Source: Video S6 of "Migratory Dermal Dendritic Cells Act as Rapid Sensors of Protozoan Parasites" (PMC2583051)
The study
The authors use intravital two-photon microscopy in the ear skin of living, anaesthetised CD11c-YFP mice (C57BL/6 background) to examine how skin dendritic cells behave in undisturbed tissue, after an inflammatory stimulus, and after microbes or particles are placed in the dermis.

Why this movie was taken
It is part of the LPS experiment. The mouse received 50 µg of LPS (a bacterial product) intravenously, to mimic systemic bacterial infection, and the ear was imaged 2 h later. No parasites or beads are stated for this movie. Yellow is YFP, which marks dendritic cells in these mice; those filmed are in the dermis. Blue is second harmonic generation from extracellular matrix. Single panel; each frame is a maximum projection of a 21 µm stack. There are 62 frames, 30 s apart, and the printed clock (hh:mm:ss) runs from 00:00:00 to 00:30:30, counting from the start of filming. Scale bar 49 µm.

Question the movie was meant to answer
How do the yellow cells behave, in position and in shape, during this half hour after LPS?

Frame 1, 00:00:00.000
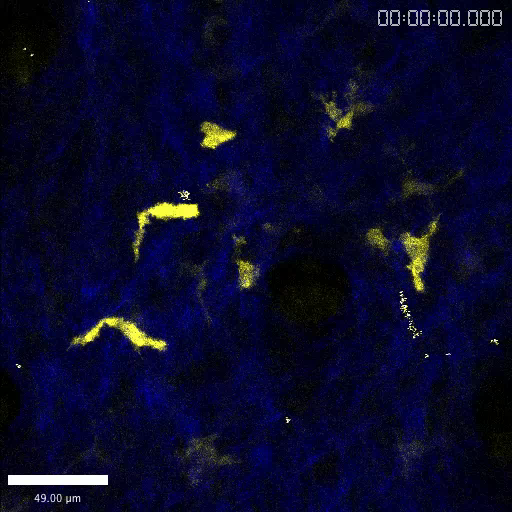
The dermal dendritic cells here are sentinels spread singly through a collagen-rich matrix, which the second harmonic signal shows as a fibrous mesh. In other work such cells sample their surroundings by extending processes and by crawling between fibres, driven by actomyosin and guided by chemokine receptors. Two hours before imaging, this mouse received LPS in the blood. LPS can act on dendritic cells directly through TLR4, or indirectly through cytokines from endothelium, macrophages and other cells. Maturing cells typically change their adhesion, cytoskeleton and antigen uptake, and later raise CCR7 to leave through lymphatics. The movie asks whether these cells crawl, stay put while moving their processes, or change shape.

At the start, the YFP cells are well separated and differ in form. One is bent, with a thick body and a thin arm; another is a bowed strand spanning about 45 µm; one is compact and wedge-shaped, roughly 17 µm long; others bear several branches. The bent cell could be crawling with a trailing tail or anchored and reaching out, which one frame cannot decide. Fainter cells probably lie partly outside the imaged slab or express less YFP. The round, matrix-free gap, about 40 µm wide, is probably a hair follicle.

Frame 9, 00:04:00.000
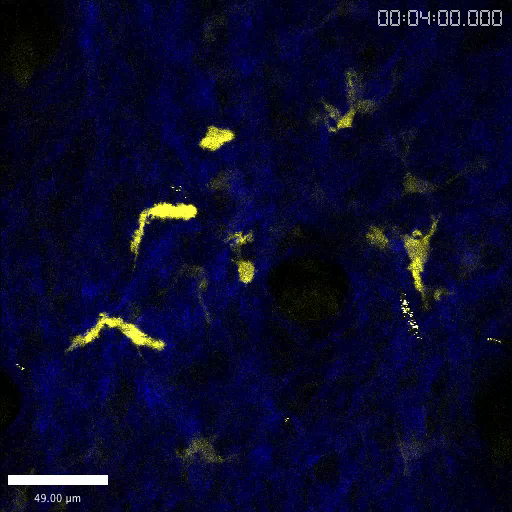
The dendritic cells are holding their positions while remodelling their edges, so over these four minutes the activity is local protrusion rather than crawling. Dermal dendritic cells crawling at a few µm per minute, as reported in other work, would have moved about a cell length, yet every cell body stays in place relative to the matrix and follicle. The bent cell keeps its blunt body fixed while its thin arm lengthens by about 4 µm. This favours an anchored cell reaching out over one dragging a tail, since a tail should follow a moving body.

The triangular cell beside the follicle thins and extends its lower tip by roughly 8 µm, and a small dark-centred ring appears at its top, perhaps a membrane loop or a large vesicle. The branched cell lengthens one arm while reshaping others, and the wedge-shaped cell loses its notch. Actin polymerisation probably drives these changes, with adhesion holding the bodies. Whether LPS caused the arrest cannot be judged without untreated skin.

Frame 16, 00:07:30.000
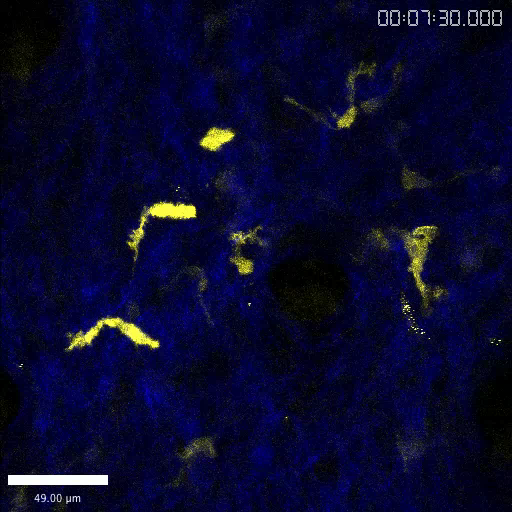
The dendritic cells stay anchored while some of them redistribute their processes quickly, so arrest of the cell body does not mean the cytoskeleton is idle. The branched cell shows this best: its short side branches give way to a thin arm reaching about 28 µm from the body. Most of that growth comes between about 5 and 6 min, then slows, while another arm hooks at its tip and the body barely moves. Local actin assembly, perhaps along gaps between fibres, probably drives this. Dim cells reach out too: the one above the triangular cell sends a thin process about 40 µm from its body, and a hooked cell between the bent and lobed cells extends a faint arm toward the bowed cell.

Beside the follicle, the triangular cell loses its thin upper process as its top broadens into a flat edge. The ring there gives way to a dark slit under a bright rim, which favours a membrane fold over a vesicle. Across the follicle, the neck between the round body and the branched fragment, faint from the start, becomes clearer, supporting one cell. The bowed cell withdraws one end by about 3 µm, whereas the wedge-shaped cell hardly changes, so remodelling varies between neighbours.

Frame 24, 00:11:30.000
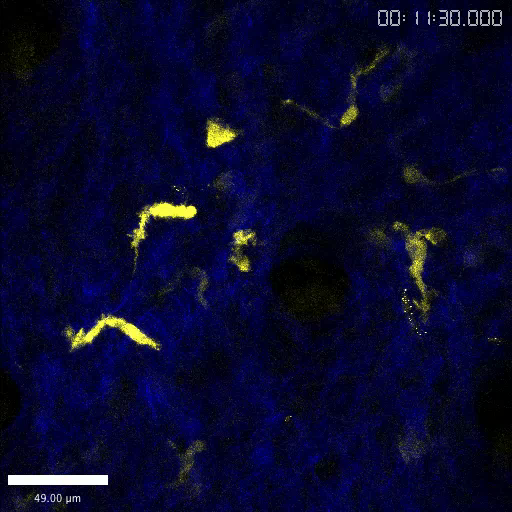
The bright dendritic cells still hold their places, but remodelling now reaches cells that had been quiet, so shape activity seems to come in bouts rather than marking fixed cell types. The wedge-shaped cell, nearly static before, pushes out a broad corner from about 9.5 min and becomes triangular, its centre shifting only about 3 µm.

Protrusion and withdrawal run side by side. The branched cell unhooks its upper arm and extends it about 10 µm while its long side arm stays put. The triangular cell by the follicle splits its flat top into two lobes, with the second lobe clear by about 10 min, which supports a pliable membrane fold. Across the follicle, the lobed cell pulls in its fine branches late, probably by local actin disassembly and myosin contraction.

The dim hooked cell lengthens its arm toward the bowed cell while its opposite tail shortens by about 8 µm from around 9 min. Extension at one side with withdrawal at the other gives it the polarity of a cell preparing to crawl. A faint rounded body also leaves the branched cell's side, drifting about 11 µm. It may be a separate dim cell crawling past, so the side lobe may not have belonged to the branched cell.

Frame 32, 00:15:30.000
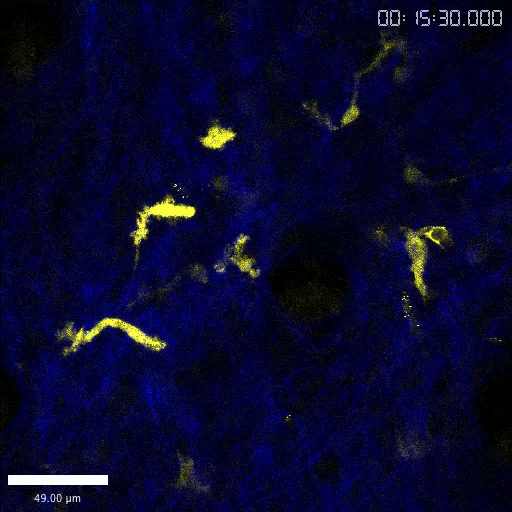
The bright dendritic cells still keep their bodies in place, but this interval is dominated by process turnover: extensions built earlier are dismantled while others form. The branched cell's long side arm, stable until about 13.5 min, pulls back roughly 10 µm and its tip splays, so a finished arm is not a permanent anchor. Actin disassembly with myosin pulling probably drives the withdrawal. The dim hooked cell turns over its processes in one direction: its tail shortens by a further 10 µm or so, at about 3 µm/min, and its rear rounds up, while a thin arm now reaches nearly 40 µm ahead toward the bowed cell. This resembles a cell polarising to crawl.

Beside the follicle, the triangular cell loses about 10 µm of its lower tip, while one upper lobe becomes a bright-rimmed ring around a darker centre, mostly after 13.5 min. This could be a membrane cup folding around fluid or an unlabelled object, or a thin sheet with thick edges; uptake itself is not shown. Across the follicle, the lobed cell grows a faint, knob-ended process about 10 µm long and pushes its lower lobe outward.

The wedge-shaped cell loses its sharp upper corner and becomes ragged. The faint rounded body shifts another 10 µm or so, and a dim spread cell beyond the bowed cell narrows as its centre shifts about 6 µm, so arrest may not be universal.

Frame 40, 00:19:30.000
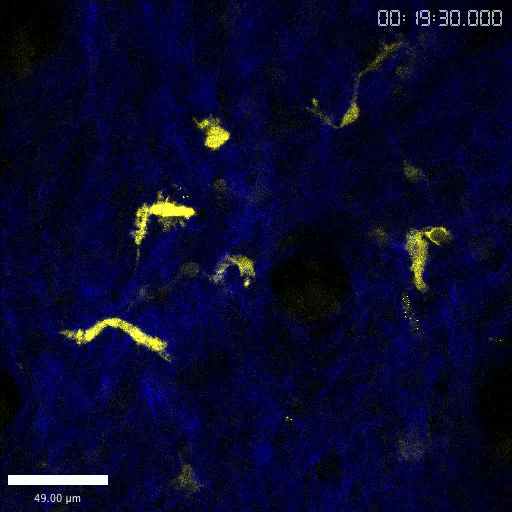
The dendritic cells still hold their positions, but several now reorganise their outlines at once, so protrusive activity shifts around each cell rather than stopping. The lobed cell changes most: it absorbs its upper arm, mainly between 17.5 and 19 min, and its former knobbed process thickens into one limb of an arch about 20 µm wide. It may be wrapping around a fibre or unlabelled cell, or simply repositioning its processes. The dim hooked cell nearly pauses, with its rounded rear advancing only about 5 µm while its long arm stays in place. Above the triangular cell, the dim cell's 40 µm process disappears by about 18 min; because its body is fading too, this may be withdrawal or loss from the imaged slab.

The wedge-shaped cell rounds up and sends out a side lobe of about 8 µm from around 17.5 min. The bent cell turns a slight swelling on its underside into a fine fringe, and the bowed cell trades its splayed end for a single taper while extending its other tip by about 7 µm. Local actin assembly and myosin retraction probably act together.

The triangular cell's ring persists at roughly 10 µm, larger than typical macropinosomes, which favours a membrane cup or loop. The faint rounded body by the branched cell barely advances, leaving its identity as a crawling cell uncertain.

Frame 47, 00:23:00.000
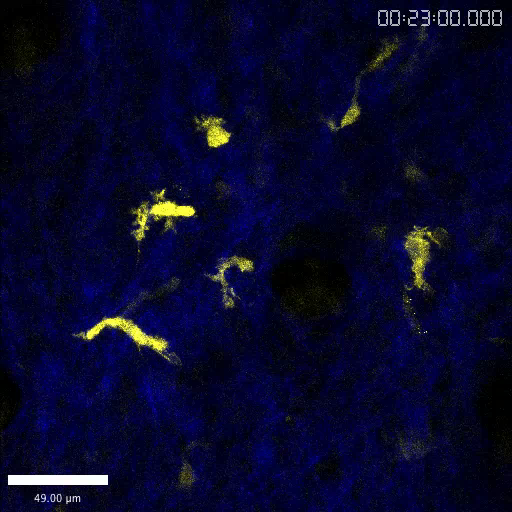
The bright dendritic cells continue to reshape in place, but the dim hooked cell now crawls. Its rounded rear, nearly still until about 20 min, flows into the arm it had laid toward the bowed cell, and its rear edge advances about 15 µm at 4 to 5 µm/min. Reaching first and then bringing the body along fits actin-driven extension followed by rear contraction, and shows that this tissue still permits migration.

Across the follicle, the lobed cell pulls in the short limb of its arch, whose tip had just formed a bright knob, within about a minute. The opposite limb, its former knobbed process, grows by roughly 12 µm and sprouts fine branches. This exchange fits repositioned processes better than stable wrapping around a target. The triangular cell's rim dims strongly, mostly after 20.5 min, but the round outline of about 10 µm persists around a faintly labelled centre, so neither opening nor uptake is shown.

The branched cell withdraws another 10 µm or so of its side arm, leaving a stub. The bent cell's fringe resolves into a few pointed branches, with its blunt end fixed. The bowed cell retracts one end by about 7 µm and advances the other by about 5 µm, its bend shifting slightly the same way. It may be sliding slowly along its axis, probably through coupled actin protrusion and rear contraction.

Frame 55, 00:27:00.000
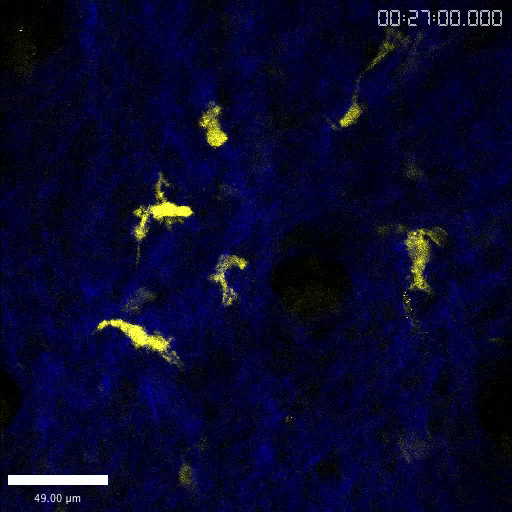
The bright dendritic cells mostly remain anchored while they consolidate some processes and retract others, and the dim hooked cell completes its crawl. Its rear edge advances another 12 µm or so, stops at about 26 min, and the cell compacts beside the bowed cell, roughly 30 µm from where its body began. Arrest is therefore not universal among the labelled cells.

The bent cell extends an upper branch by about 8 µm, mostly from 24 min, while much of its underside fringe shrinks and its blunt end stays put. Its actin-building sites have probably shifted from one side to the other. The wedge-shaped cell swings its ragged side lobe round and thickens it, mostly after 25 min, so the cell becomes elongated, with little movement of its base.

The bowed cell pulls in one end by roughly 10 µm and thickens in the middle, while its other end advances only about 2 µm, so its centre shifts about 6 µm. Rear withdrawal is outpacing forward growth, so shortening and slow displacement occur together, probably by actomyosin contraction.

Near the follicle, a faint bridge links the triangular cell to the dim neighbour about 13 µm away that has been there since the start. This may be a new process from either cell, or their overlap in projection.

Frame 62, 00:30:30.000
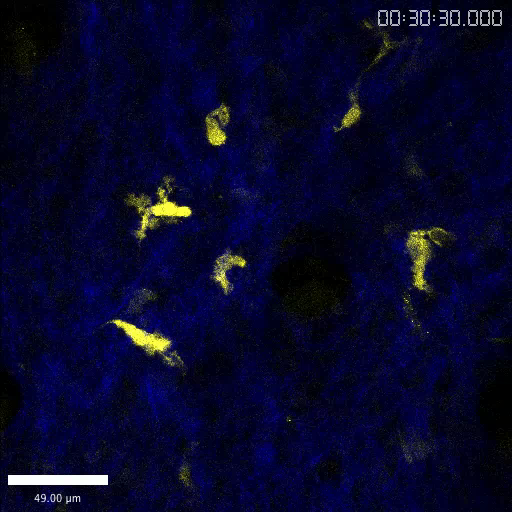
Most bright dendritic cells end the half hour close to where they began, still remodelling their edges. The bent cell spreads a small side knob into a broad, faint sheet about 10 µm across, mostly from 28 min, while its fine lower tip withdraws and its upper branch crumples. Branched actin assembly probably drives the sheet while myosin pulls in other processes, with the blunt end still fixed. The lobed cell retracts its lower limb by about 6 µm into a smooth crescent. The bowed cell draws in another 7 µm or so at one end while the other barely advances, so its centre moves about 3 µm further and it ends as a shorter strand displaced along its own axis. The hooked cell stays compact beside it, so its crawl has paused.

The wedge-shaped cell opens a loop around a dark gap at its top by about 29 min, and the rim of the triangular cell's persistent round lobe brightens again. Such shapes fit pliable membrane folds; uptake remains unshown. The triangular cell's faint bridge largely fades.

The brightest cells are therefore largely anchored but active. In this study's movie of dermal dendritic cells with no LPS stated, most bright cells crawl about one to four body widths in 15 min. That contrast is consistent with slowing after LPS, but one movie of each cannot establish it. Departure through lymphatics is not seen.

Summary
Dermal dendritic cells sample tissue by pushing out and withdrawing processes. Actin assembly and myosin contraction probably drive this, while adhesion or confinement by matrix fibres holds the cell body. Two hours after LPS, most bright cells stayed anchored and remodelled in bouts. By 7.5 min the branched cell had built an arm of about 28 µm, which it dismantled from 13.5 min and left as a stub by 23 min. The triangular cell formed a round, rimmed lobe of about 10 µm by 15.5 min; its rim dimmed by 23 min and brightened again by 30.5 min, but the outline never disappeared. The lobed cell arched by 19.5 min, exchanged limbs by 23 min, then became a crescent. The bent cell kept its blunt end while replacing a single arm with several branches. The bowed cell moved its centre about 6 µm one way by 14.5 min, then about 17 µm back the other way as it withdrew one end and shortened. A dim hooked cell crawled: it extended an arm, drew in its tail, then moved its body along the arm.

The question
Most bright cells keep their positions and change shape continually. The wedge-shaped, bent, branched and triangular bodies end within about 5 µm of their starting places, while their processes grow, retract, branch and loop; compare 0, 15.5 and 30.5 min. The lobed cell's centre ends roughly 10 µm away and the bowed cell's about 11 µm away, mostly through uneven loss and gain of processes (23 and 30.5 min). Among dim cells, the hooked one moves about 30 µm, so migration is not abolished. In this study's movie of dermal dendritic cells with no LPS stated, most bright cells crawl about one to four body widths in 15 min; here the wedge-shaped, bent and triangular cells shift less than half a width. This is consistent with slowing after LPS, but one movie of each cannot show that LPS caused it.

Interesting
1. The dim hooked cell crawls in steps. Its tail shortens from about 9 to 15.5 min at roughly 3 µm/min, its rounded rear nearly pauses until 20 min, then its rear edge advances at 4 to 5 µm/min and stops near 26 min beside the bowed cell. It could be a dendritic cell that escaped arrest, or another CD11c-expressing cell type. I am confident of the movement, not of the identity. Deeper stacks with subset markers would test it.

2. A rimmed round lobe persists on the triangular cell, and a loop with a dark gap appears late on the wedge-shaped cell. They could be membrane folds or thin sheets with thick edges, fluid uptake, or wrapping around unlabelled cells. I am confident of the shapes, not of the function. Fluorescent dextran and labelled leukocytes would separate these.

3. The bent cell keeps a smooth, blunt end while its other side branches. This could reflect lasting polarity or attachment to an unseen structure. Confidence is moderate, from one cell. Vessel or nerve labelling, an actin reporter and integrin blockade would test it.

